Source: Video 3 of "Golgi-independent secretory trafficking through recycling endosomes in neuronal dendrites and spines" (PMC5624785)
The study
The authors use cultured rat cortical neurons to follow newly made synaptic membrane proteins through the secretory pathway in dendrites. Cargo is held in the endoplasmic reticulum (ER) by self-associating FM domains and released when a drug (DDS) is added.

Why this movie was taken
It shows the photobleaching assay used to see individual mobile vesicles against a dim background. A live neuron expresses GFP-Rab11 (green, recycling endosome marker) and 3xFM-mCh-GluA1 (red, the AMPA-type glutamate receptor subunit used as cargo), filmed 150 min after ER release. Left panel: GFP-Rab11; middle: mCh-GluA1; right: merge. Part way through the recording, a stretch of dendrite (about 50 µm in the paper's description of the assay) is bleached with a targeted laser to remove both signals; imaging covers before and after. Single-plane spinning disc confocal, 4 Hz; the printed clock runs from 0.00 to about 64.75 s. Scale bar 20 µm.

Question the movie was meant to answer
What labelled structures, if any, can be seen in the bleached stretch over time, how do they move, and how do the green and red signals relate?

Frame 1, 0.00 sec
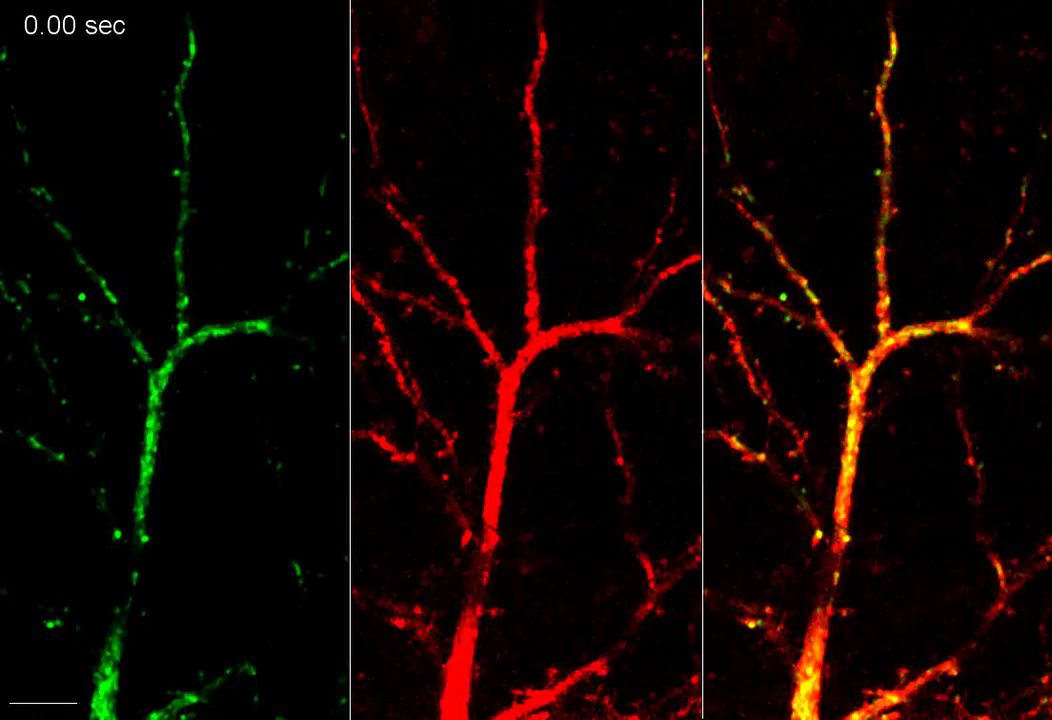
This is the branching dendritic arbor of a living cortical neuron, 150 min after mCh-GluA1 was released from the ER. New receptors leave the ER, mature and travel in vesicles that microtubule motors carry along the shaft. Rab11, a small GTPase on recycling endosomes, marks a compartment known from other work to return internalised AMPA receptors to the surface; new receptors may pass through it too.

GluA1 already occupies the thick, probably proximal trunk and its finer daughter branches, including small lateral protrusions that are probably spines. Its near-continuous signal likely sums receptor in the plasma membrane, endosomes, secretory carriers and any remaining ER, which this view cannot separate. GFP-Rab11 is more granular, especially in thin branches, as expected for discrete endosomes. The two overlap along the shafts, but in such a crowded dendrite overlap does not prove that they share a vesicle.

Bleaching one stretch should erase the resident pool, so that vesicles entering from unbleached neighbours stand out and can be tested for carrying both proteins. The trunk below the fork is still bright, apart from a shorter dim segment nearer its base, where the dendrite may leave the focal plane or have been bleached earlier. A single frame cannot show movement.

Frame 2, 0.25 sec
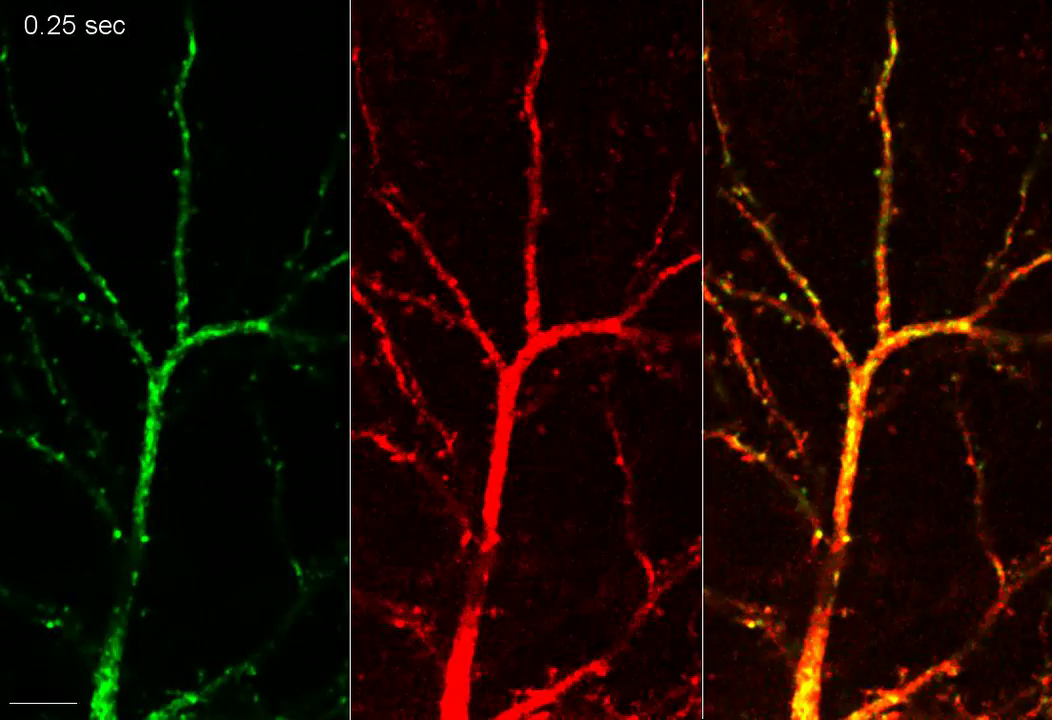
The dendrite has not visibly changed in this quarter second, and little change is expected. Microtubule motors in other neurons move vesicles at roughly 1 µm per second, so even an active carrier would advance only about 0.25 µm, near the limit of what this view resolves. The brightest Rab11 puncta, including those just beside the branches, stay in place, and GluA1 still fills the trunk and daughter branches, so bleaching has not yet begun.

Faint Rab11 signal now joins many puncta along the thin branches. Because it appears across the whole arbor at once, it is best read as a change in image rendering, not recruitment of Rab11. It does qualify the earlier note: the gaps between puncta are not empty, and the first frame exaggerated the granularity. This dim pool could be cytosolic Rab11, which in other cells cycles on and off membranes, or small unresolved endosomes. Either would help hide single moving vesicles before the bleach.

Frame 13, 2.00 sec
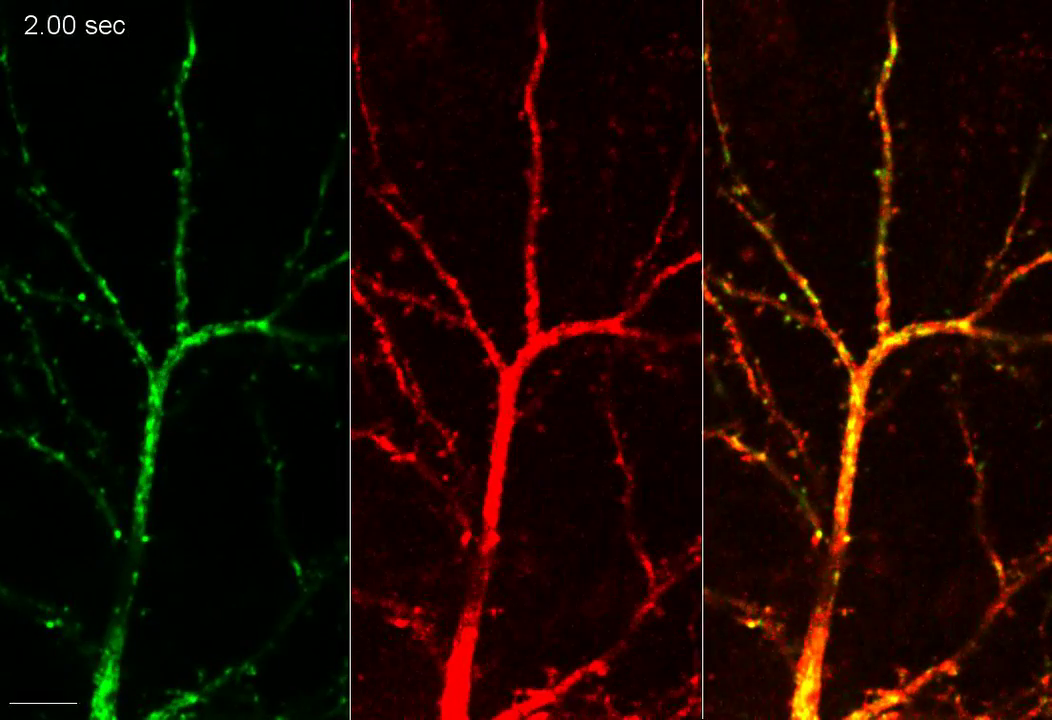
Some Rab11 endosomes are already moving in the thinner branches, although the arbor as a whole keeps its Rab11 and GluA1 distribution over these 1.75 seconds. In the left daughter branch one Rab11 structure slides toward the fork while another leaves the same region outward, and others shift in both directions along the central branch. Each advances several micrometres by the printed bar, which fits motors on microtubules and not diffusion. Opposite directions within one branch are expected from the mixed-polarity microtubules known in dendrites.

Other Rab11 puncta, especially those just beside the branches and trunk, stay in place, so these endosomes are probably paused or tethered, some perhaps near spines. Within the thick trunk no vesicle can be followed, because a moving carrier adds little light to the resident receptor and endosome pool around it. GluA1 movers are equally hard to see, since receptor fills every shaft. The dim segment near the trunk base persists and its origin remains unresolved.

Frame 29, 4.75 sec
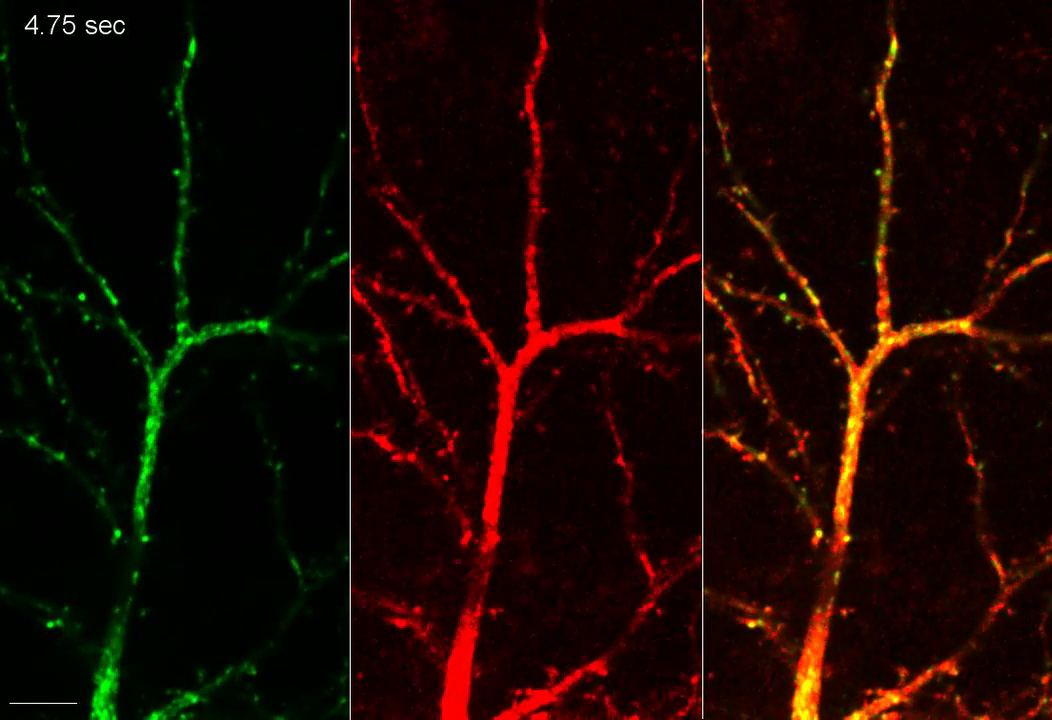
Rab11 endosomes keep travelling in the daughter branches while resident Rab11 and GluA1 still fill the trunk. The left-branch structure that was heading for the fork continues inward, covering about 21 µm in 3.5 s by the printed bar, while its outward-moving neighbour goes on toward the branch's far end. In the central branch endosomes also run both ways. Motile and stationary Rab11 compartments therefore coexist in the same dendrite: the isolated puncta beside the branches have not moved in nearly 5 seconds, which strengthens the view that they are tethered or paused. GluA1 along the trunk is essentially steady.

The stationary spots differ in content. One bright punctum beside a left-hand branch is rich in Rab11 with little GluA1, another near the trunk carries both, and a nearby spot is mostly GluA1. Not every Rab11 endosome therefore holds much of this cargo, and the GluA1-rich spot may be receptor on a spine surface or in a Rab11-poor compartment. The crowded receptor signal still prevents a clear test of whether moving vesicles carry both.

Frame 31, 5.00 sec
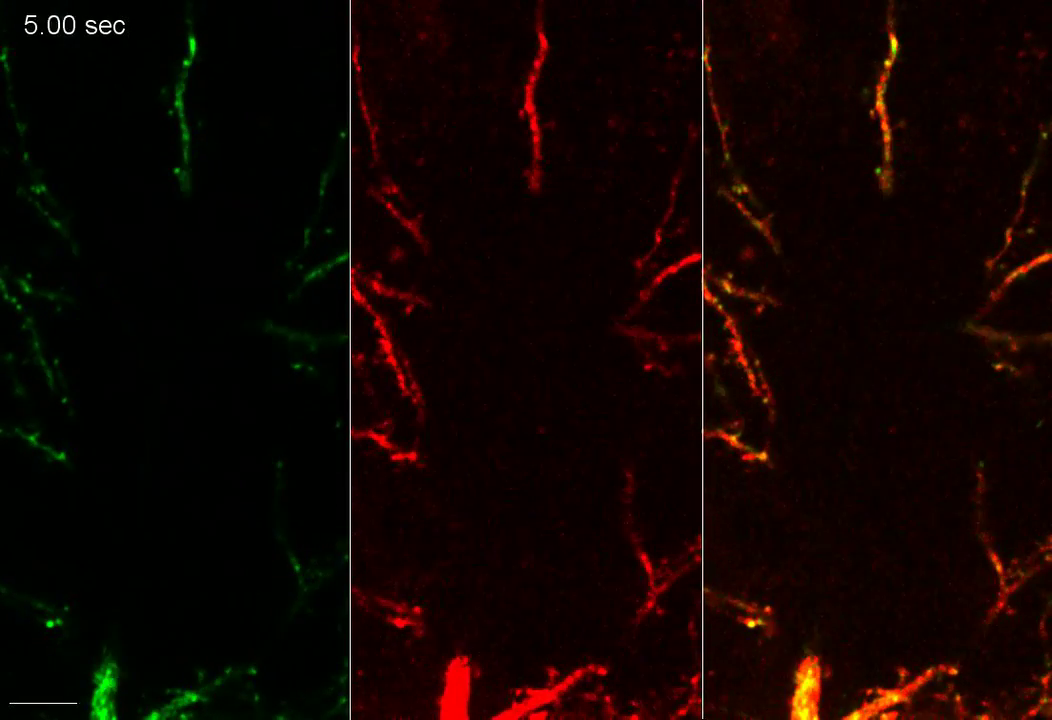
The laser has now bleached the GFP and mCherry across the middle of the arbor. The dendrite itself should still be there with its receptors and endosomes, but they no longer fluoresce. Rab11 and GluA1 signals vanish together from the upper trunk, the fork and the near parts of the daughter branches, with fairly sharp cut-offs in several separate processes. Transport could not empty them so abruptly, although the real bleach may have lasted longer than the clock step.

The dark zone spans roughly 130 µm from the trunk base into the central branch, more than the 50 µm described. It also removes the stationary puncta beside the trunk and left branch, so those cannot be followed further.

The trunk base and outer branches keep both labels, leaving sources of visible carriers on either side. No vesicle has clearly entered yet. At about 1 µm per second, one would need tens of seconds to reach the fork, whereas membrane diffusion should blur the edges much more slowly.

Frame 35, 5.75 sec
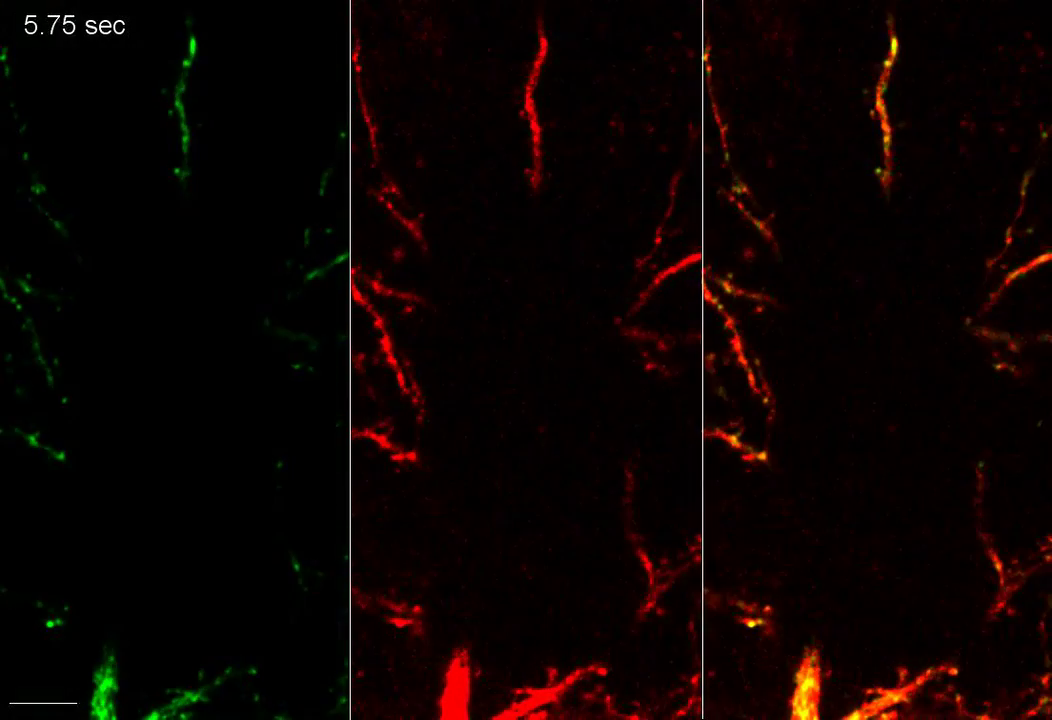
The bleached dendrite is still almost entirely dark, but the first Rab11 structure is beginning to enter from the left branch. At 5.0 s it sits at the cut edge; by 5.5 s its leading side has moved about 2 µm inward by the printed bar. So early and local a shift suggests an endosome that was already running when the laser fired and that escaped the bleach. GluA1 shows no entry yet, and the lack of any broad return in the half second after the bleach means that the loss is not a very brief dark state of the fluorophores.

In the last view both labels and the background dim everywhere at once while the bright endosomes hold their places. This is a change in image rendering, not Rab11 leaving membranes, and it makes 5.75 s a poor moment to judge dim cytosolic Rab11.

The unbleached processes keep their outlines without beading or retracting, so the laser caused no obvious immediate damage, although the bleached stretch itself cannot be checked.

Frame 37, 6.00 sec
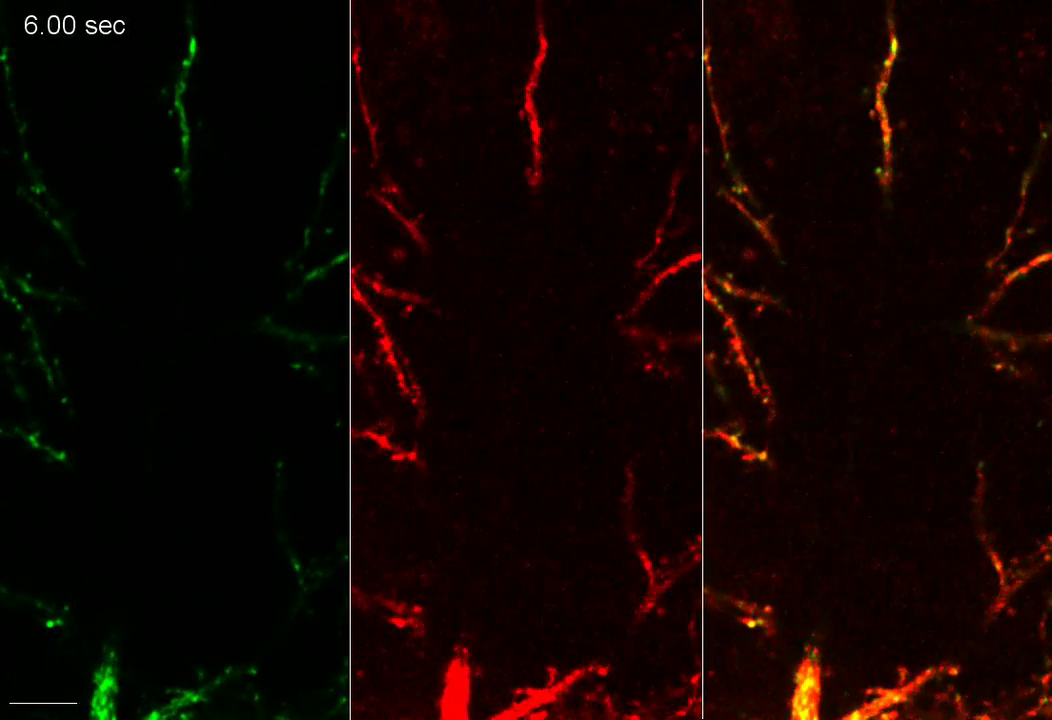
Rab11 is entering the bleached dendrite from several cut ends, and in the left branch it does so as a discrete structure. By 6.00 s that structure has separated from the edge and lies about 5 to 6 µm inside it by the printed bar, which is too compact and too directed for soluble protein spreading out. A motor-driven recycling endosome is the better reading. Rab11 also projects a few micrometres beyond the GluA1 edge at the lower end of the central branch and in the right branch. There the signal is more tapered, so soluble GFP-Rab11, an arriving endosome or less complete bleaching of GFP than of mCherry at the margin could each contribute.

GluA1 keeps its boundaries. A transmembrane receptor diffuses slowly, and no GluA1 carrier stands out yet.

The dim Rab11 between puncta reappears across the whole arbor at once, so it reflects image rendering and not recruitment.

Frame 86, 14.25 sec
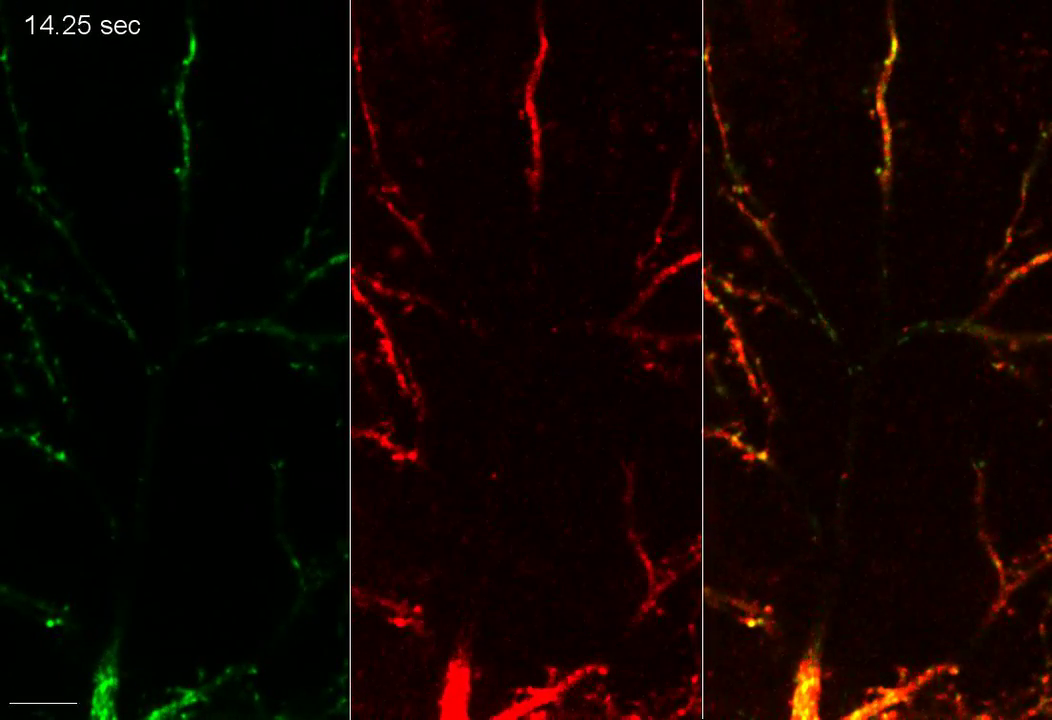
Rab11 endosomes and the first GluA1 carriers are now running through the bleached dendrite. Rab11 enters mainly as discrete moving structures: several travel down the left branch, the leaders reaching the fork by about 14 s, and a side-by-side pair moves in from the right branch with more behind it. A faint even Rab11 glow also rises along the trunk and fork at once, but only to a few percent of the pre-bleach signal. That glow fits fast cytosolic Rab11; the puncta fit motors.

GluA1 edges barely move, and its return begins as single spots. One enters the trunk near 11.75 s and climbs about 8 µm toward the fork from 12.75 to 14.25 s, near 6 µm/s by the printed bar, with a weak Rab11 spot running with it. Another comes in from the right branch beside a moving Rab11 structure. Travel both toward and away from the trunk base fits motors on mixed-polarity microtubules. These are the first signs that some mobile carriers hold both proteins, or travel very close together.

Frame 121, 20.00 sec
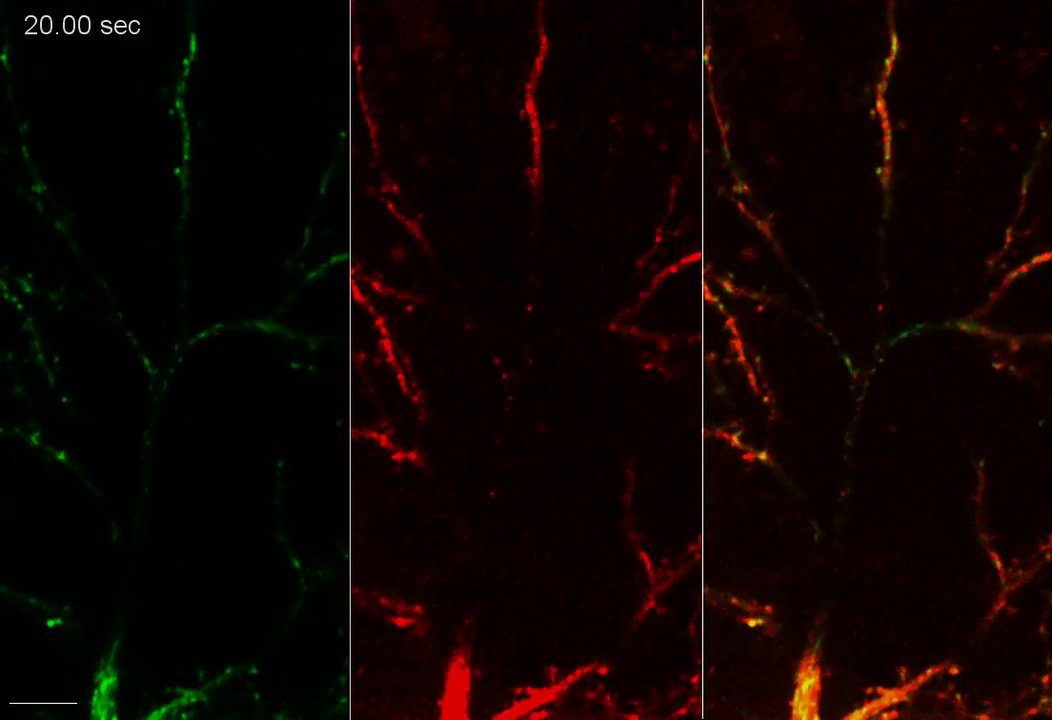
Individual GluA1 carriers cross the bleached dendrite in opposite directions, some with Rab11 and some without. In the left branch, two GluA1 spots move toward the fork between about 16 and 20 s while elongated Rab11 structures move with them, and the right-branch carrier keeps matched Rab11 from about 12.7 to 19 s. Shared motion over many frames is better evidence than overlap that receptor rides in recycling endosomes. By contrast, the bright carrier descending the central branch advances about 8 µm from 18 to 20 s with almost no Rab11, so Rab11 is not on every carrier.

The trunk carrier climbs about 24 µm from 14.25 to 18 s, then slows and stops near the fork. By the printed bar these runs reach 4 to 6 µm/s, whereas newly made GluA1 in hippocampal dendrites averages 1.5 to 1.7 µm/s (PMC10118384). Along with the oversized bleach zone, that makes me suspect the bar overstates distances.

Rab11 now lines both side branches and the upper trunk; the central branch lags.

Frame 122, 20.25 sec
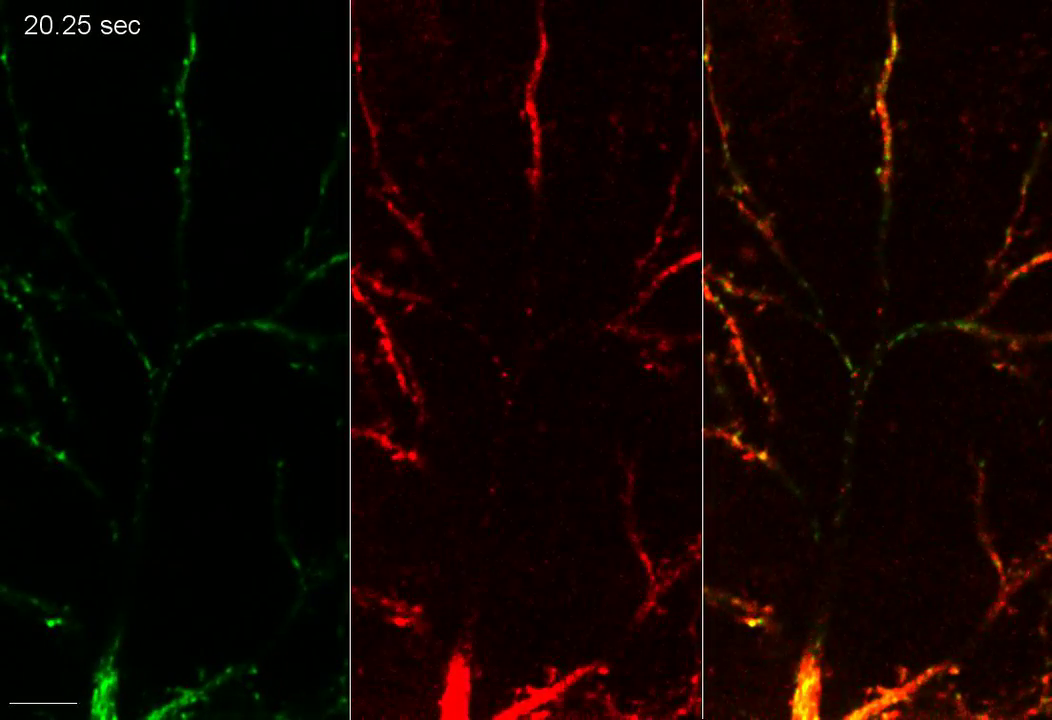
GluA1 carriers in the bleached dendrite barely move in this quarter second, as expected. The central-branch carrier edges about 1 µm closer to the fork, a step small enough to be uncertain alone but continuous with its earlier motor-driven run. The two brightest spots at the fork hold position, and one is the trunk carrier that has just slowed there. Carriers can therefore stall at the fork, perhaps as they switch between the microtubule tracks of different branches.

A very faint GluA1 trace now links the left and right branches to the fork. It appears at once, together with stronger background grain, because the view at 20.00 s was rendered dimmer than its neighbours, so it is not sudden receptor entry. It shows that the bleached branches are not empty of receptor signal between spots, and my sharp GluA1 edges partly reflected hidden dim signal. That pool could be incompletely bleached receptor or dim unresolved carriers. Rab11 structures still line the fork and upper trunk; a single short step cannot test shared movement.

